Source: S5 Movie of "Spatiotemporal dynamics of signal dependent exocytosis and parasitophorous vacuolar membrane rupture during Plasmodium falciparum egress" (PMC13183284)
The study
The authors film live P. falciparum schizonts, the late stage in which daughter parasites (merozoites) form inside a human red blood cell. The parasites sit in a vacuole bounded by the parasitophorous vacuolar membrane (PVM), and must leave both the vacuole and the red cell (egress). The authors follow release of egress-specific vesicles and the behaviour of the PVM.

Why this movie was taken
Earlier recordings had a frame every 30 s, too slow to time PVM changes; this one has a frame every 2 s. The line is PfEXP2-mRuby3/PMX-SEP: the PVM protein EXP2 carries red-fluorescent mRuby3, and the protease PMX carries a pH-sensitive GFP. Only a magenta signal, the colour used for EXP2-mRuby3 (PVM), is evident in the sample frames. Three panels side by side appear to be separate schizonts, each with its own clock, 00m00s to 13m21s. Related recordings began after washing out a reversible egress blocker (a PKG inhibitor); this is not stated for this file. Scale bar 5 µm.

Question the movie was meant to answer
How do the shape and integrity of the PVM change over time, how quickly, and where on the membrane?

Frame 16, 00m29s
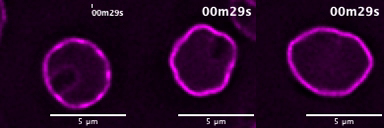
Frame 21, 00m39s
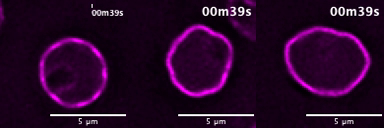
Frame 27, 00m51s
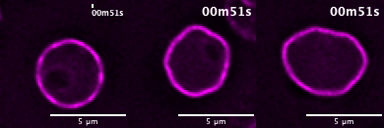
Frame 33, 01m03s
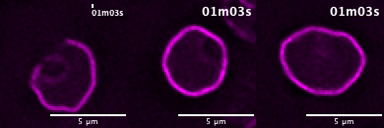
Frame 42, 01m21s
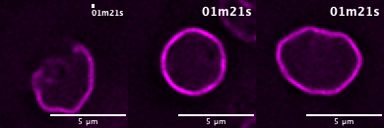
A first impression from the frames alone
The PVM regains its old lobes at rupture, as if rounding had lifted it off merozoites that stayed in place. Frames: the second schizont has dips between bulges (frame 16), loses them when circular (frame 46), and by frame 58 shows scallops again, including a dip on the side bearing the dark patch, close to where one lay before. The dark patch is hard to see at frame 46 and is clear again at frame 58. The largest also regains a flattened side and corners after opening. Inference: rounding may be a reversible separation of PVM from merozoites, by luminal fluid or membrane tension, without rearrangement of the cluster. Rupture then drops the sheet back onto the same template. This would separate 'merozoites rearrange' from 'membrane is lifted', which the notes leave open. The rounding itself is known; this template-like return is not addressed in the background.

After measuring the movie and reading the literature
Torn malaria vacuole sometimes regains its old outline
Before malaria parasites escape, the bumpy membrane around them becomes round; in two of eight cells measured it clearly went back to nearly its earlier bumps within seconds of tearing, while most others did so weakly or not at all.

No marker here shows merozoites or the vacuole lumen, so the proposed mechanism, membrane lifted off merozoites that stay put, cannot be tested directly. What can be tested is the outline.

The membrane around a mature schizont is bumpy, becomes nearly circular, then tears. In the two cells the first reader named, the old outline does come back. The second schizont is circular at frame 51 and scalloped at 52; the largest is circular at 130 and has its flat top and corners by 131-134. With size, shift and ellipse removed, the torn outline matches the earlier one at r=0.87 (turned 10°) and r=0.93 (turned 4°); other cells reach 0.39-0.69 at their best rotation. Against this, the second cell's match is only 0.48 without rotation, a faint dent survives its rounding, and the largest cell's earliest frames fit better at 120°.

It is not a rule. A clear return occurs in 2 of 8 cells. The first schizont does not return, and its internal ring shifts as it tears. In S4 two cells are weak or inconsistent and two show none; one of these is scalloped until it tears, then smooth. One S3 cell returns moderately.

The best explanation for the two cells is that their contents kept roughly the same arrangement and the slack sheet settled back on them. The dark patch keeps its sector, by eye. Indirectly, interior DIC texture in two other cells mostly stays correlated before rupture and changes at rupture; but one never rounded fully, the other was already changing and did not return, and texture is not a merozoite label. The largest cell narrows from 5.3 to 4.5 µm, so its contents are squeezed or reoriented; elastic recoil of a deformed cluster is a serious rival. Section area does not grow, so swelling is not supported, in line with the nearest paper opened (PMC11731718), although one section cannot settle volume.

The source paper reports rounding and single-site rupture but, in the text and figures read, compares no outlines; Fig 3A happens to show an indented outline after rupture, while Fig 4A looks smooth. S3 Fig was not opened. Two older papers most likely to describe this could not be opened. Deciding test: surface and lumen labels in 3D through rounding and rupture.

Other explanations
1. The tensed PVM squeezes the mass toward a sphere and the mass springs back. About 30%. For: panel 3 narrows from 5.3 to 4.5 µm and its x-extent is 4.7 µm after rupture even with the left side open; lifting alone does not easily give this. Against: nothing measured.
2. Host-cell shape or PVM attachments hold the lobes. About 10%. Untested: S5 has no DIC.
3. Chance match of a few lobes. About 10%. For: two cells chosen by eye out of eight; panel 2 has side peaks and panel 3's earliest frames match better at 120°. Against: maxima near 0° for frames 16-32 (panel 2) and 70-100 (panel 3), and own-cell above other-cell.
4. Focal shift or tilt at rupture. Below 5% for the two returns; it could account for some failures to return. Single optical section, cannot be excluded.
5. Dents never quite lost. Partly true: circle-to-later correlation is 0.56 in panel 2, 0.85 in S3 row 1, 0.76 in S4 row 4, 0.80 (at -14°) in S4 row 1; in panel 3 it is 0.16 at 0°. In S4 row 1 the outline after rupture resembles the circle's residual, not the earlier lobes.
6. Fluid swelling lifts the membrane: not supported, since the section does not grow, though one section cannot give volume.

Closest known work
Nearest opened: PMC11731718 (passages read). Same: EXP2-labelled PV goes irregular to round in 1-2 min, then ruptures; says volumetric work refuted swelling and suggests changed curvature or tension. Left as new: the before/after outline match in 2 of 8 cells; those passages contain no such comparison.
PMC3564835 (passages): reads the same stage as swelling; no outline return.
PMC10325081 (passages): rounding then rupture within seconds; no outline return.
PMC6368063 (Glushakova 2018) and PMC5380091 (Hale 2017) could not be opened. They are the likeliest places for an earlier description, so novelty is not secured.

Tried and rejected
Whole-contour registration: clear for panel 3, ambiguous for panel 2, ellipse-dominated. Matching with ellipse kept: fails the other-cell null for panel 3. Automatic dark-patch angle after rupture: failed, only averaged pictures remain. DIC in S4 row 3 (0.99 to about 0.2): the hemozoin locator jumped about 10 px at rupture; row 4 too noisy.
Other-movie results in full (modes>2): S3 row 1 0.18-0.71 within 20°, with rival peaks near -145° for two frames; S4 row 1 0.15-0.39; row 2 0.58-0.70 at 6-10°, rival peak near 150° and relief reduced only from 1.16 to about 0.8 px, so little was lost to regain; row 3 -0.05 to 0.12; row 4 0.26-0.64, inconsistent between frames.

